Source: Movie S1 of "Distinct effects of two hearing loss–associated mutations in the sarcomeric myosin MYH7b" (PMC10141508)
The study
The authors made recombinant human MYH7b carrying either a motor domain mutation (D515N) or a rod domain mutation (R1651Q), found together in siblings with hereditary hearing loss, and tested motor activity, structure and assembly.

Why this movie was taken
It is the wild-type reference in an in vitro motility assay with purified proteins; there are no cells in the field. Wild-type MYH7b motor fragments (S1), produced in mouse C2C12 cells and carrying mouse light chains, are fixed to a coverslip through a C-terminal tag and are not labelled. The white lines are actin filaments labelled with rhodamine-phalloidin, in buffer with 3 mM ATP and methylcellulose at 25 °C. Single panel, fluorescence microscopy with a 100x objective, one frame per second for 30 s, played at 7x; the clock is printed at top left. Scale bar 10 µm.

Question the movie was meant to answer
How do actin filaments behave on a surface coated with wild-type MYH7b motors, and, if they move, how fast?

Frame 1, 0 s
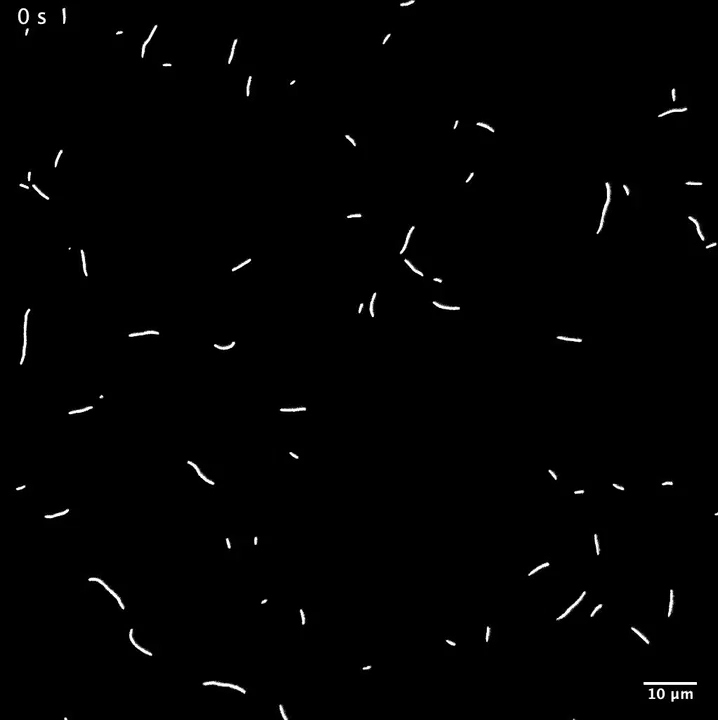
MYH7b is a sarcomeric myosin II, reduced here to its motor fragment: an actin-binding, ATP-splitting head on a lever arm stiffened by mouse light chains. From other work on this family, each head binds ATP and lets go of actin, hydrolyses the ATP, rebinds, and swings its lever as phosphate leaves; fresh ATP then releases it again. The heads are tethered by their C-terminal tags, so the stroke should push actin instead of moving the myosin. Because these motors walk toward the barbed end, a filament should glide with its pointed end leading. Without a rod, the fragments cannot assemble into thick filaments, so the assay isolates what wild-type heads do, the baseline for D515N.

At 0 s, separate actin filaments, from about 1 to 10 µm long, lie flat and in focus along their lengths, pointing in all directions, as expected when nothing aligns them. Some are gently curved, within what flexible actin allows. Phalloidin stabilises them, so growth or disassembly should contribute little to later change. The unlabelled motors are invisible, and methylcellulose also holds filaments near the glass, so lying there does not prove attachment. One frame cannot reveal motion or polarity; directed travel along a filament's own axis would be the sign of working motors.

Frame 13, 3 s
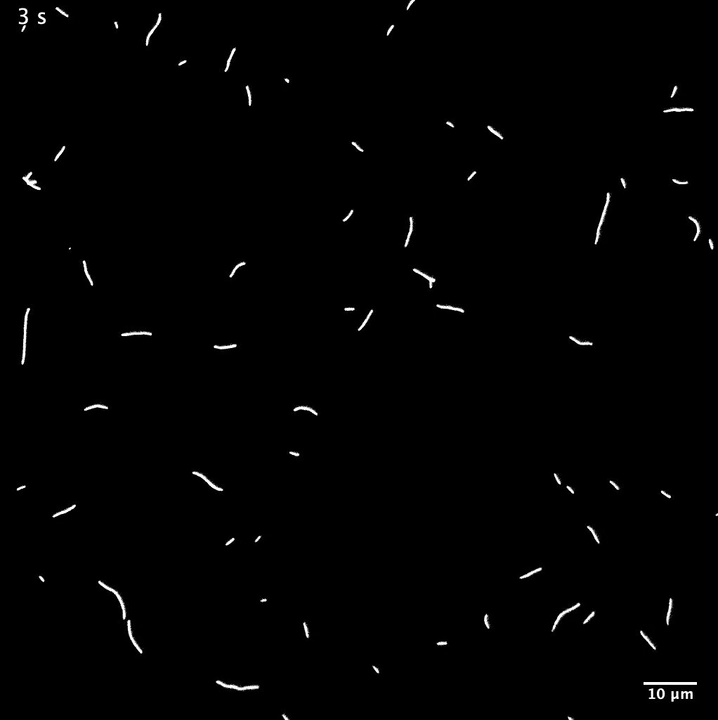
The MYH7b heads are now visibly working: most longer filaments glide along their own axes, many by about 1.3 to 2.9 µm in 3 s, with a median near 0.6 µm/s for movers of at least 4 µm. Neighbours travel in different directions, which rules out bulk flow. Single-second steps vary in size, but each mover keeps going the same way, unlike the back-and-forth sliding that diffusion under methylcellulose would give. Filament lengths hold, so this is transport, not growth. The leading end should be the pointed end, as explained earlier.

Several filaments bend at the front while the rest follows, probably because the free tip fluctuates until the next head captures it and sets the path. The shortest fragments pivot as much as they travel, probably because too few heads hold them at once.

Motion is not uniform: one filament near 10 µm long stays almost in place, and a curved one mostly straightens. Heads that fail to release actin could be anchoring them, but the frames cannot show that.

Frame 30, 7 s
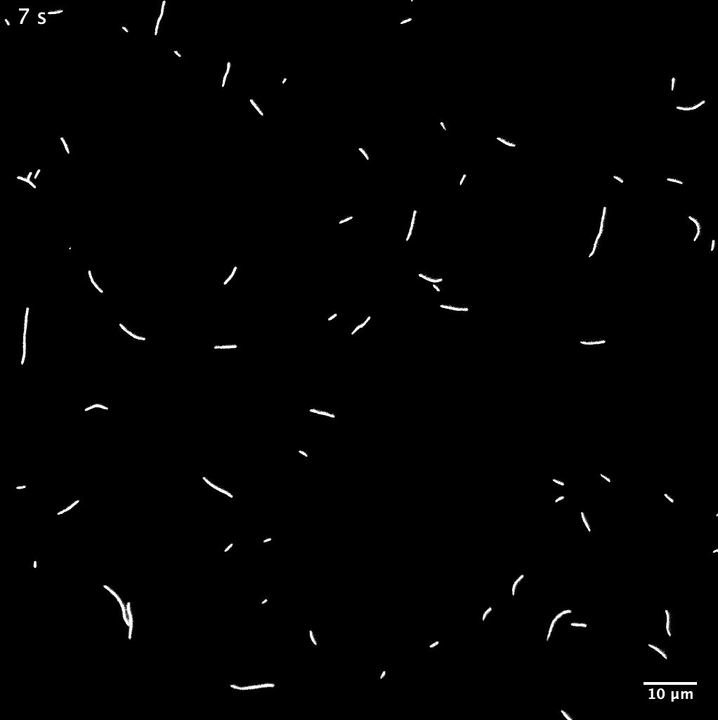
The MYH7b heads keep driving the gliding filaments along nearly the headings they had at 3 s. Moving filaments of at least 4 µm advance from about 1 to 3.3 µm in 4 s, with a median near 0.5 µm/s and the fastest near 0.8 µm/s. The longest movers are no faster than the shorter ones, so adding heads does not add speed. In other work on MYH7b, sliding speed is set by how quickly each head lets go of actin, which waits on ADP release (PMC9800208); the lack of a length effect fits that.

Two neighbouring filaments approach head-on, overlap and slide past one another. The same motor-coated surface drives them in opposite directions, so each filament's own polarity probably sets its heading. Another filament follows its front end around a bend.

Not all motion lasts: one filament of about 5 µm that covered almost 3 µm by 3 s halts within the next second and stays put. The long stalled filament has not advanced, and a curved one near the edge keeps both its place and its bend, as if pinned at several points. Non-releasing or damaged heads could do this, but the unlabelled motors cannot confirm it.

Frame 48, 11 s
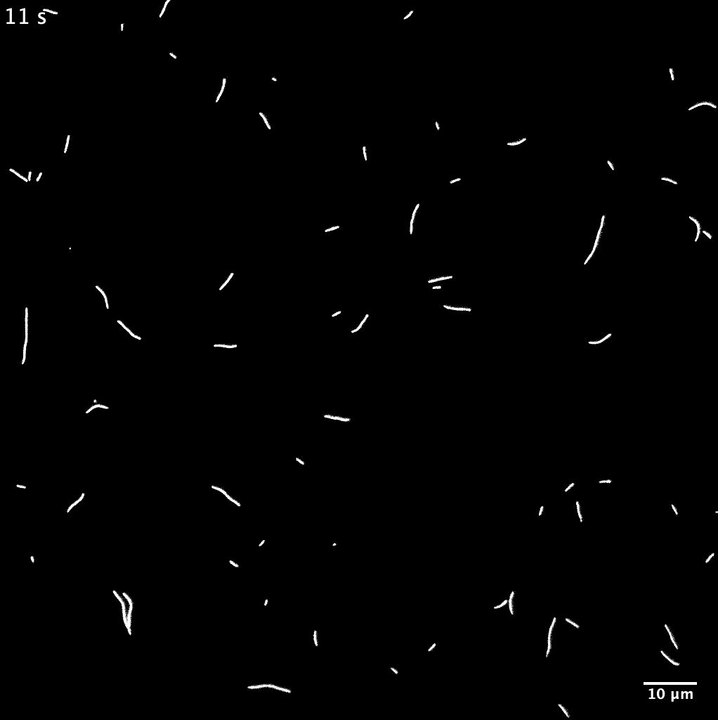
The MYH7b heads are still driving sustained gliding, with the faster filaments advancing about 2.8 to 3.6 µm in 4 s (0.7 to 0.9 µm/s), although the median mover is nearer 0.5 µm/s. One curved filament about 7 µm long slides out of its own bend, its tail following the path of its front and straightening as it leaves. That is how a flexible filament should move when many heads guide it along its length.

Two of the gliders, about 4.5 and 3 µm long, are driven together: at 11 s the shorter one's front arrives at the side of the longer one. The two are still distinct filaments at that point.

Not every filament keeps pace: one about 5 µm long creeps roughly 0.7 µm, and one of about 4 µm bows briefly but stays put. Because others of similar length glide well, length alone does not explain this; local drag, perhaps from heads slow to release actin, is plausible. The long stalled filament briefly hooks one end while its body holds still, so that tip is probably free and the rest pinned.

A very short fragment swings through a large angle as it travels, which fits sparse attachment.

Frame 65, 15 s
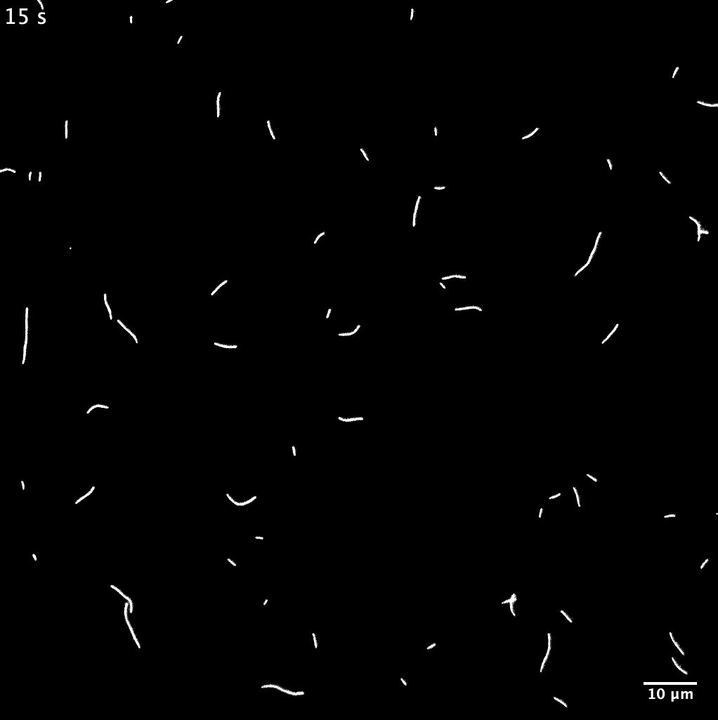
The MYH7b heads are still turning over ATP steadily: most moving filaments about 4 to 10 µm long advance 2 to 3.1 µm in 4 s, slightly above the pace of the previous interval. One of the longest covers about 3 µm, again matching the faster shorter movers.

One filament nearly 7 µm long swings its front through a wide turn while its body follows, leaving it U-shaped. The heads grip actin without fixing its heading, so the unsupported tip probably wanders until new heads capture it. Two overlapping filaments slide apart in opposite directions, so contact does not lock them together.

The pair that met at 11 s behaves differently. The shorter filament, about 3 µm, lies across the longer, which stops gliding, so the two look like one branched tangle. Either could be held by the surface or by the other.

Two specks leave view, at least one dimming first. They are probably tiny, weakly held fragments wandering out of focus, since larger filaments do not fade.

The long stalled filament and a few others hold position beside moving ones, so ATP shortage is unlikely; local pinning remains plausible.

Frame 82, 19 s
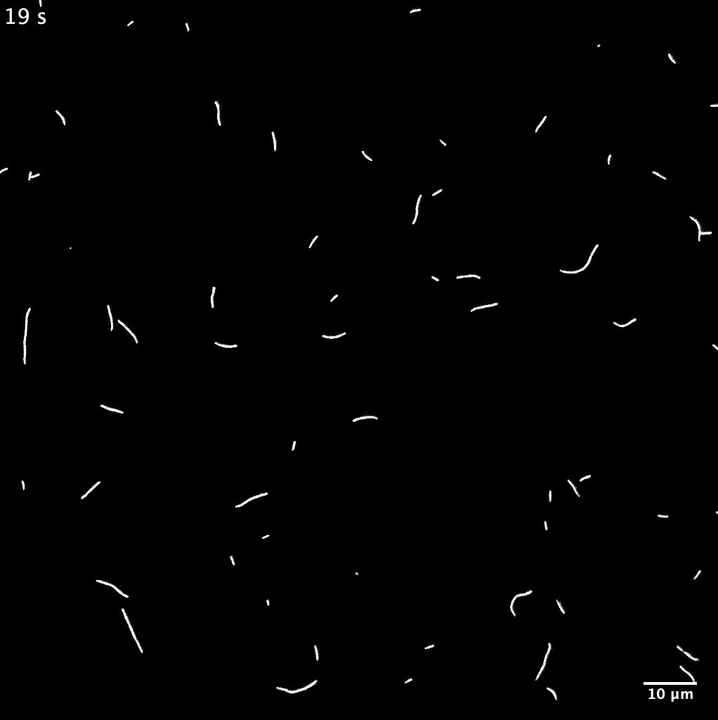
The MYH7b heads hold their pace with no sign of running down: moving filaments of at least 4 µm have a median near 0.56 µm/s, and several of about 4 to 8 µm advance 2.7 to 3.3 µm in 4 s. The filament that was U-shaped at 15 s glides on and straightens as its tail clears the bend, so the turn was a temporary path and not lasting damage. Another filament, about 10 µm long, now swings its front through a similar turn while its tail follows at about 0.6 µm/s, again showing how loosely the heads constrain the free tip.

Pinning proves reversible: the filament of about 5 µm that had stood still since about 4 s starts again between 15 and 16 s and covers almost 3 µm by 19 s. The reverse also happens in the overlapping pair. Once apart, one member glides about 3 µm, while the other, near 9.5 µm, moves about 1 µm by 16 s and then stops.

The tangle of the two filaments that met at 11 s opens into a hook. The longer one stays put while the shorter swings round and slides outward from its end, so the hook is probably both filaments lying end to end.

The long stalled filament still holds. Near it, a mover travels about 2 µm past a stationary neighbour, strengthening the case for local pinning over any general loss of motor activity.

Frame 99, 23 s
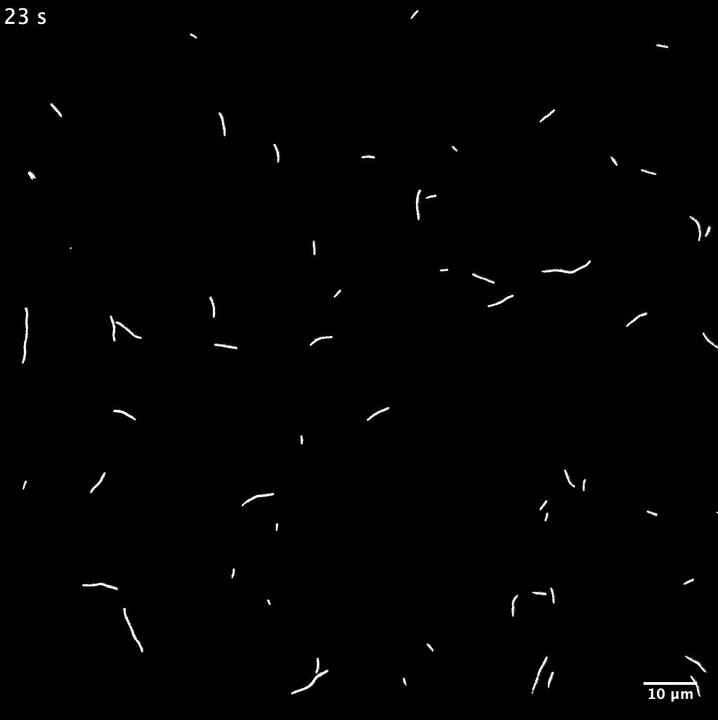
The MYH7b heads now separate the two filaments that had joined into a hook. The hook, about 7 µm long in all, parts at its bend between 20 and 21 s. The part with the fixed end, about 4.5 µm, stays put, while the other, near 3 µm, glides away at roughly 0.6 to 0.8 µm/s. These are the lengths of the two gliders that met at 11 s, so this is best read as two whole filaments coming apart, not one filament snapping. Heads probably pushed the shorter one off the end of its pinned partner, which shows again that contact between filaments does not bind them for good.

Elsewhere the pace holds: most moving filaments of at least 4 µm advance about 2 to 3 µm in 4 s. One near 10 µm covers about 3 µm, its tail rounding the bend its front took, so length still does not limit speed.

The long stalled filament remains fixed, as does the filament of about 9.5 µm that stopped at 16 s after passing its neighbour. Both lie among moving filaments, again pointing to local pinning.

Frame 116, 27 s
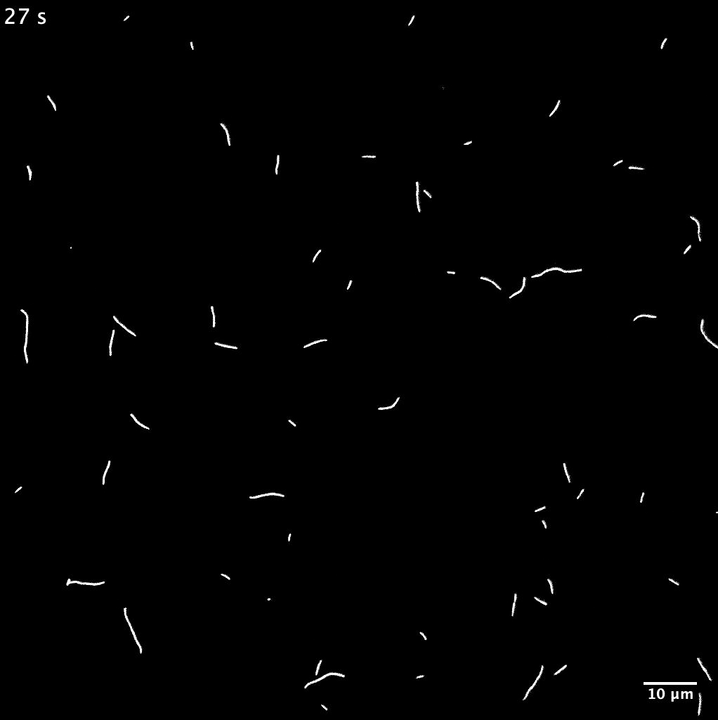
The MYH7b heads are still cycling through ATP after 27 s. Most moving filaments of at least 4 µm advance about 1.3 to 3 µm in 4 s (median near 0.5 µm/s), within the spread of earlier intervals, and one near 5 µm reaches roughly 1 µm/s as its front swings through a turn. The longest mover, near 10 µm, covers only a little over 2 µm, while another of about 7 µm covers 3 µm. Local drag, or how many heads grip productively, probably matters more than length.

A short fragment lies across the end of the curved, pinned filament near the edge, slides along, then clears it, while the pinned one does not move. The final jump, about 2 µm in 1 s, is faster than the other filaments glide, so the fragment probably came loose and diffused; it says little about whether the heads beside the pinned filament are active. The long stalled filament hooks its free tip again while its body holds.

Another tiny fragment, out of view at 23 s, is back by 25 s ahead of a gliding filament. It had been nearby earlier, so it is probably the same weakly held piece returning into focus, though a new landing is possible. The glider's front reaches it by 27 s, and the outcome is not yet visible.

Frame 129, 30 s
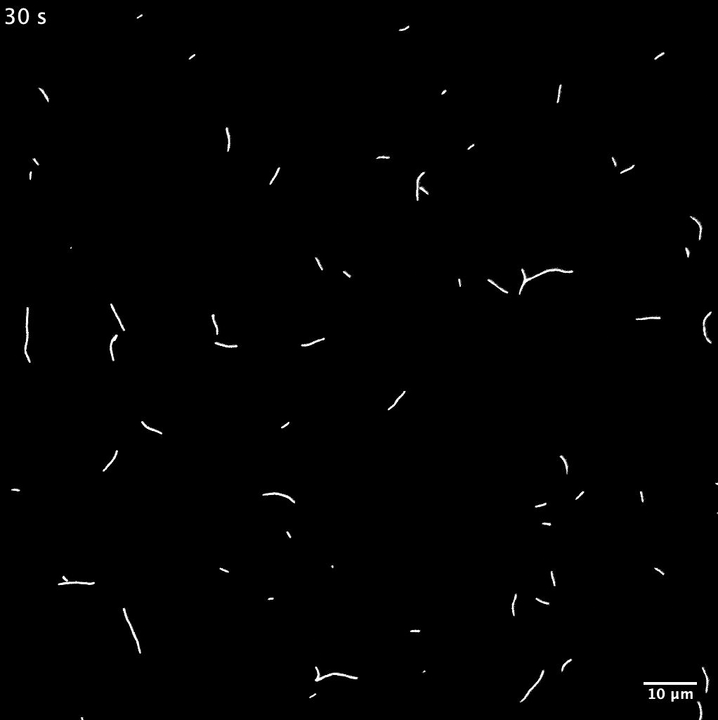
The MYH7b heads still drive gliding at 30 s, with moving filaments of at least 4 µm advancing about 1.3 to 2.1 µm in 3 s (median near 0.5 µm/s), and the fastest 2.5 µm. Over the movie the median mover stays at 0.5 to 0.6 µm/s with no clear decline, so ATP and active heads last. This agrees with 0.60 µm/s reported earlier for wild-type human MYH7b (PMC9800208) and is the baseline for D515N.

The glider that had reached a tiny fragment slides past it, so the contact did not stop it. The longest mover, near 10 µm, advances about 1.8 µm until its front meets a shorter filament crossing its path. Both had kept moving, but the outcome is not visible.

Two fragments near 1 µm each, in contact since about 19 s and looking like one of about 2.4 µm, part again. Both were separate before they touched, so this is not a filament breaking.

The long stalled filament loses its hook at one end and stays bent at the other while its middle holds, so pinning probably lies along its body. Several others still barely move.

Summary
MYH7b heads, tethered by their C-terminal tags and fuelled by ATP, cycle through binding, stroke and release, known from related myosins. Because the heads cannot travel, they push actin instead. From 3 s to 30 s most filaments glide along their own axes in unrelated directions, with a median of 0.5 to 0.6 µm/s and no clear decline, so ATP and active heads last. Filaments slide past each other head-on (about 4 to 16 s) and round tight turns with the tail following the front, as in the U-shaped one at 15 s. Free tips probably wander until new heads capture them, which also explains why the shortest fragments swing as they travel. A minority resist: one filament near 10 µm keeps its body in place throughout, as does a curved one near the edge, while neighbours glide. Probably a few non-releasing or damaged heads pin them. Two gliders that meet at 11 s tangle, open into a hook and part at 20 to 21 s with their original lengths.

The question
Clearly for whether filaments move, and reasonably for how fast in this field. Wild-type MYH7b moves actin: of about 27 filaments of at least 4 µm tracked for 11 s or more, 23 glide, with a median of 0.55 µm/s (standard deviation 0.12), while a few stay fixed and others pause. That agrees with 0.597 ± 0.057 µm/s reported earlier for wild-type human MYH7b (PMC9800208). One fast filament about 5 µm long covers roughly 20 µm in 30 s. Opposite headings and unchanged lengths exclude flow and growth. Measured the same way, the companion D515N field has more stalled filaments (9 to 12 of 14 to 18 at a time, against 3 to 6 of 21 to 25 here) with movers in a similar speed range. One field of each, without a no-ATP control, cannot establish how D515N differs.

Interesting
1. Pinning is reversible. One filament of about 5 µm glides until 3 s, stands still from about 4 to 15 s, then covers about 5 µm by 23 s. Another, about 9.5 µm, stops at 16 s after sliding past a neighbour and holds to 30 s. Filaments may meet and escape slow-releasing heads. The pauses are clear; the cause is a guess. The same laboratory's earlier protocol already spun out inactive heads with actin and ATP (PMC9800208), so adding unlabelled blocking actin, which raises the moving fraction in other assays (PMC6494787), would be a further test.

2. Speed does not clearly rise with length above about 4 µm (rank correlation 0.19, 23 movers). This suggests enough heads engage for actin release to limit speed, as ADP release does for MYH7b in other work (PMC9800208). Moderately sure, since few filaments are long. Tracking at several motor densities and ATP concentrations would test it.

3. Filaments that collide can join for many seconds and still separate intact. The 4.5 and 3 µm gliders stay together from 11 to 20 s, and two 1 µm fragments from about 19 s until they part near the end. Each looks like one filament breaking unless followed from before contact. The lengths match; what holds them together is unknown. Two-colour actin would settle identity.

